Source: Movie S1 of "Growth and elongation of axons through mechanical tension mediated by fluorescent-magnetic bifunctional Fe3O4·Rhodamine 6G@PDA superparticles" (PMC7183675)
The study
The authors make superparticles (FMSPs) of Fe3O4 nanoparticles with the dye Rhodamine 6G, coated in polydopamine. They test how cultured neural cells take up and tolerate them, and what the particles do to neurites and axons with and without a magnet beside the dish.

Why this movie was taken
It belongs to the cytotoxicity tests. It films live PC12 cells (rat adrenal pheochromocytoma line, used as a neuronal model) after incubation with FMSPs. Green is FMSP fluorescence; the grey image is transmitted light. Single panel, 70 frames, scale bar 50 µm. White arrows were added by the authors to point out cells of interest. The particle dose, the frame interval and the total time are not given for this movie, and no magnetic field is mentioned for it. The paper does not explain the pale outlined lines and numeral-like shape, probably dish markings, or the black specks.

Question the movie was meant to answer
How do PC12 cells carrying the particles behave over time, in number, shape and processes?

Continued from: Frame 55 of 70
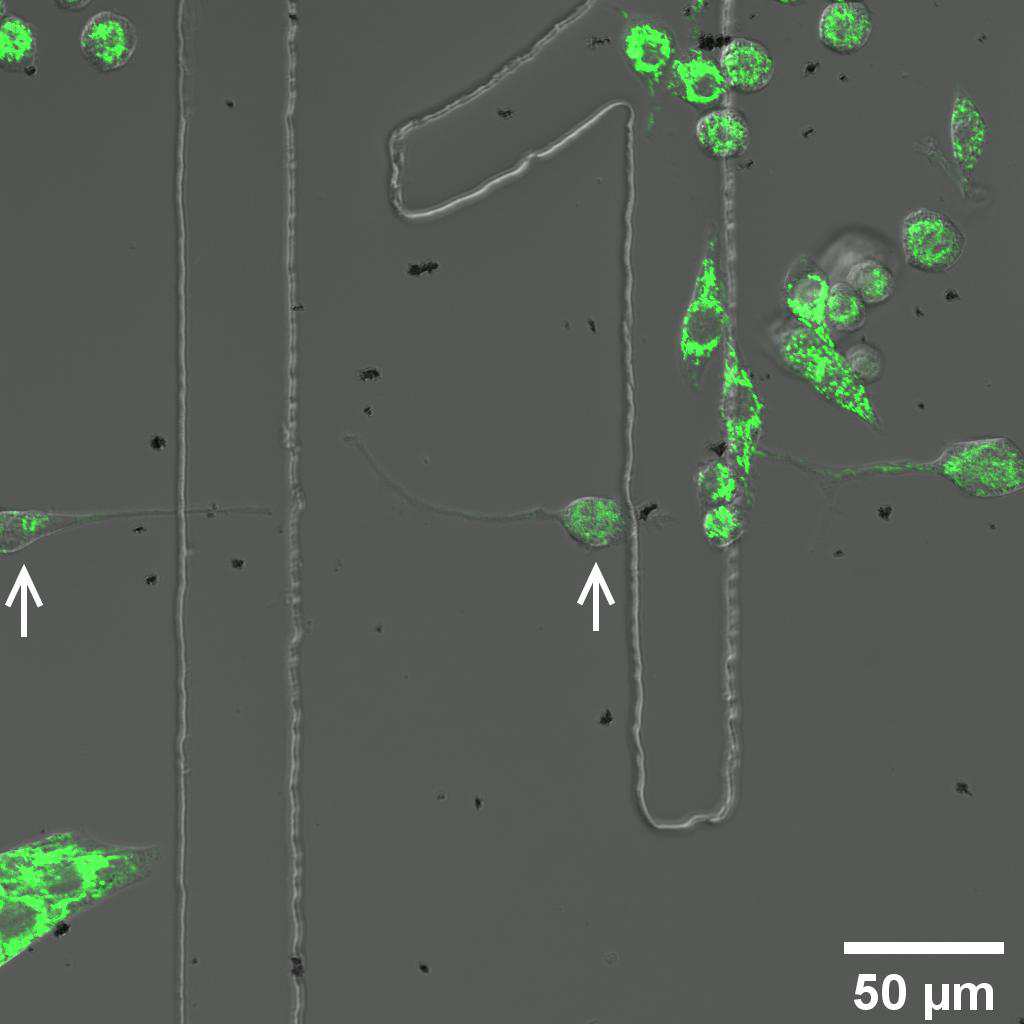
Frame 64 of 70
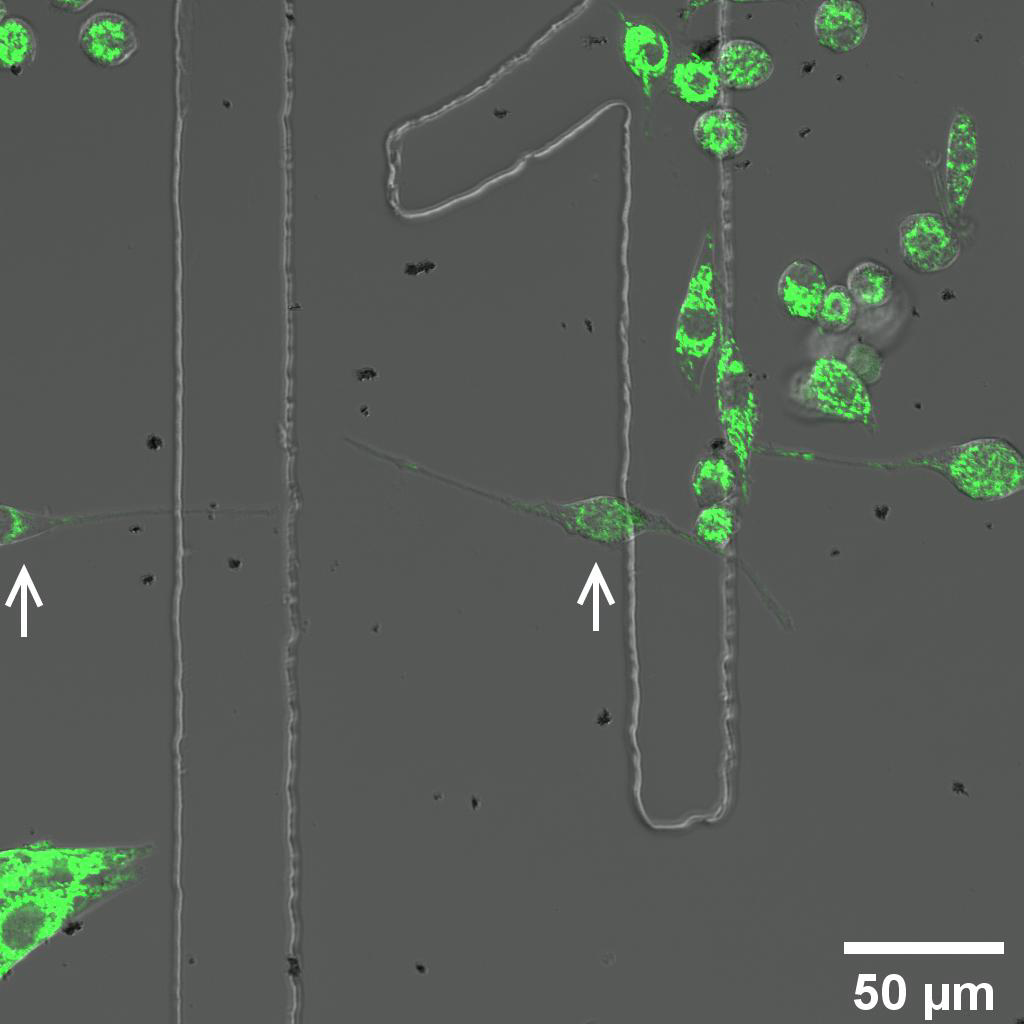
The sister near the cluster respreads instead of dividing, so its compaction was not mitotic entry. It first straightens its curved rear process, whose tip stays in place, suggesting tension against a distal adhesion. A ruffled front protrusion then advances beneath the touching spheres; by frame 59 a thin, flat tip emerges beyond them, and by frame 63 it forms part of a continuous front process of roughly 60 µm. Probably actin leads and microtubules consolidate behind it.

The right-edge cell similarly simplifies its shape. It keeps both branches until frame 60, then loses the lower one as its kinked process straightens into a single line to the cluster within a frame. Release of the side anchor probably let tension pull the shaft straight. FMSP granules now sit far along it, probably carried by motor transport or moved by flow.

In the clump, the loaded elongated cell parts from its bright neighbour and gradually shortens from about 40 to 26 µm. It now shows a single nucleus-like oval. The neighbour rounds, its granules packed to one side. Weakening adhesion is plausible; death is not shown.

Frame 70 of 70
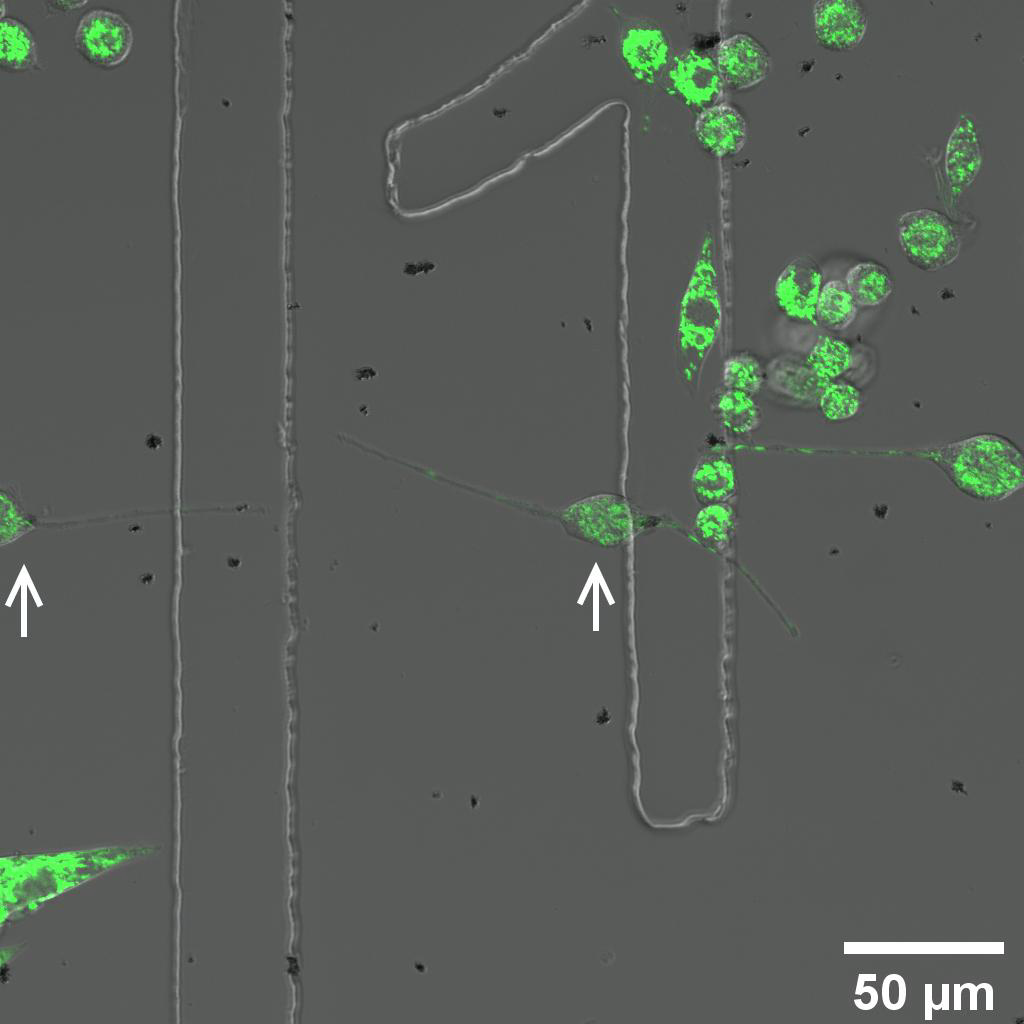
A brightly loaded PC12 cell now appears to divide, the best evidence so far that a substantial FMSP load is compatible with mitosis. The elongated cell just above the touching spheres withdraws both ends over two frames, becomes one sphere with dispersed FMSP, and one frame later is two adjoining spheres about 12 to 13 µm across, both carrying granules. No furrow is caught, but the sequence matches the earlier divisions. The lower daughter briefly turns angular and ruffled, yet neither spreads. In the clump, the shortened cell follows the same path: it loses its single nucleus-like oval, becomes a smooth sphere with dispersed granules, and in the last frame is two spheres about 12 µm across. This is probably a division too, although a blurred cell overlaps it.

Correction: the heavily loaded lower-left cell was probably two apposed cells. The lower one pulls away and largely leaves view, while the upper stays spread with its tip anchored.

The arrowed sister keeps both processes nearly unchanged, suggesting temporary stabilisation; the far daughter's soma leaves briefly, then returns. Dividing, migrating and persistently rounded cells coexist at the end, with no clear death visible.

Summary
PC12 cells carrying FMSPs kept adhering, exploring and entering mitosis; the interval is unknown, so times are frame numbers. Processes probably rest on microtubules and actin-driven tips, while actomyosin powers retraction, rounding and cytokinesis. A lightly loaded neighbour rounded and furrowed by frame 17, but its daughters then probably merged again into one binucleate cell (frames 23 to 29). A brighter corner cell and a right-edge cell probably divided at frames 17 and 18. The arrowed bipolar cell lengthened its leading process, rounded by frame 22, and divided by frame 25, with similar FMSP signal in both daughters.

The arrowed daughters rebuilt long processes by frame 33 and were probably separate by frame 39. One migrated outward, partly by moving its soma along an anchored outline. The other stayed near the cluster and was bipolar again by frame 64. Three brightly loaded cells probably divided near frames 39, 67 and 70. FMSP signal rose in much of the field; the two sisters together reached about twice their parent's signal by frame 50, probably through continued uptake or dye release, with focus and cell shape contributing.

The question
The movie answers partly. Lightly loaded cells round, divide, respread and regrow processes (arrowed lineage, frames 23 to 47), and keep them to frame 70. Brighter cells can stay spread and extend processes (lower-left cells, frames 10 and 33), and probably divide (frames 17, 39, 67 and 70). A moderately loaded daughter at the right edge respread by frame 23, but the brightest pairs did not spread within view. Some cells stay round throughout, and no clear death appears. Net cell number cannot be judged because cells cross the frame edge, overlap and leave focus, and one division probably reversed. Without unloaded controls, a known dose or a viability marker, the movie shows that particle-carrying cells can function, not that particles have no effect.

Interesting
The first division probably failed late. The bridge reopened by frame 24, one nucleus-like oval passed through it at frame 25, and one soma held two ovals at frame 27. I am fairly confident, though no membrane label excludes overlap. A black aggregate lay against the bridge. In other cells, long carbon nanotubes caught in the contractile ring block cytokinesis and leave binucleate cells (PMC4910772), but the arrowed pair separated with an aggregate beside its own cleavage site, so a particle cause is only a guess. Counting binucleate cells with and without particles would test it.

The paired spheres in the cluster stay round from frame 39 to 70, whereas lightly loaded daughters respread within one or two frames. Their parent was already round for at least 35 frames before dividing, so poor adhesion probably preceded mitosis. High load, crowding or poor substrate could explain it. A dose series with integrin or paxillin reporters, on uniform substrate, would help.

Both arrowed daughters rebuilt processes along strands left by their parent, one at once (frames 24 to 25), the other at frame 31. Retraction fibres carry such shape memory in other cells (PMC7614879). I am confident of the reuse on the cluster side, less so on the far side, where the strand is very faint. Laser-cutting the strands would test guidance.

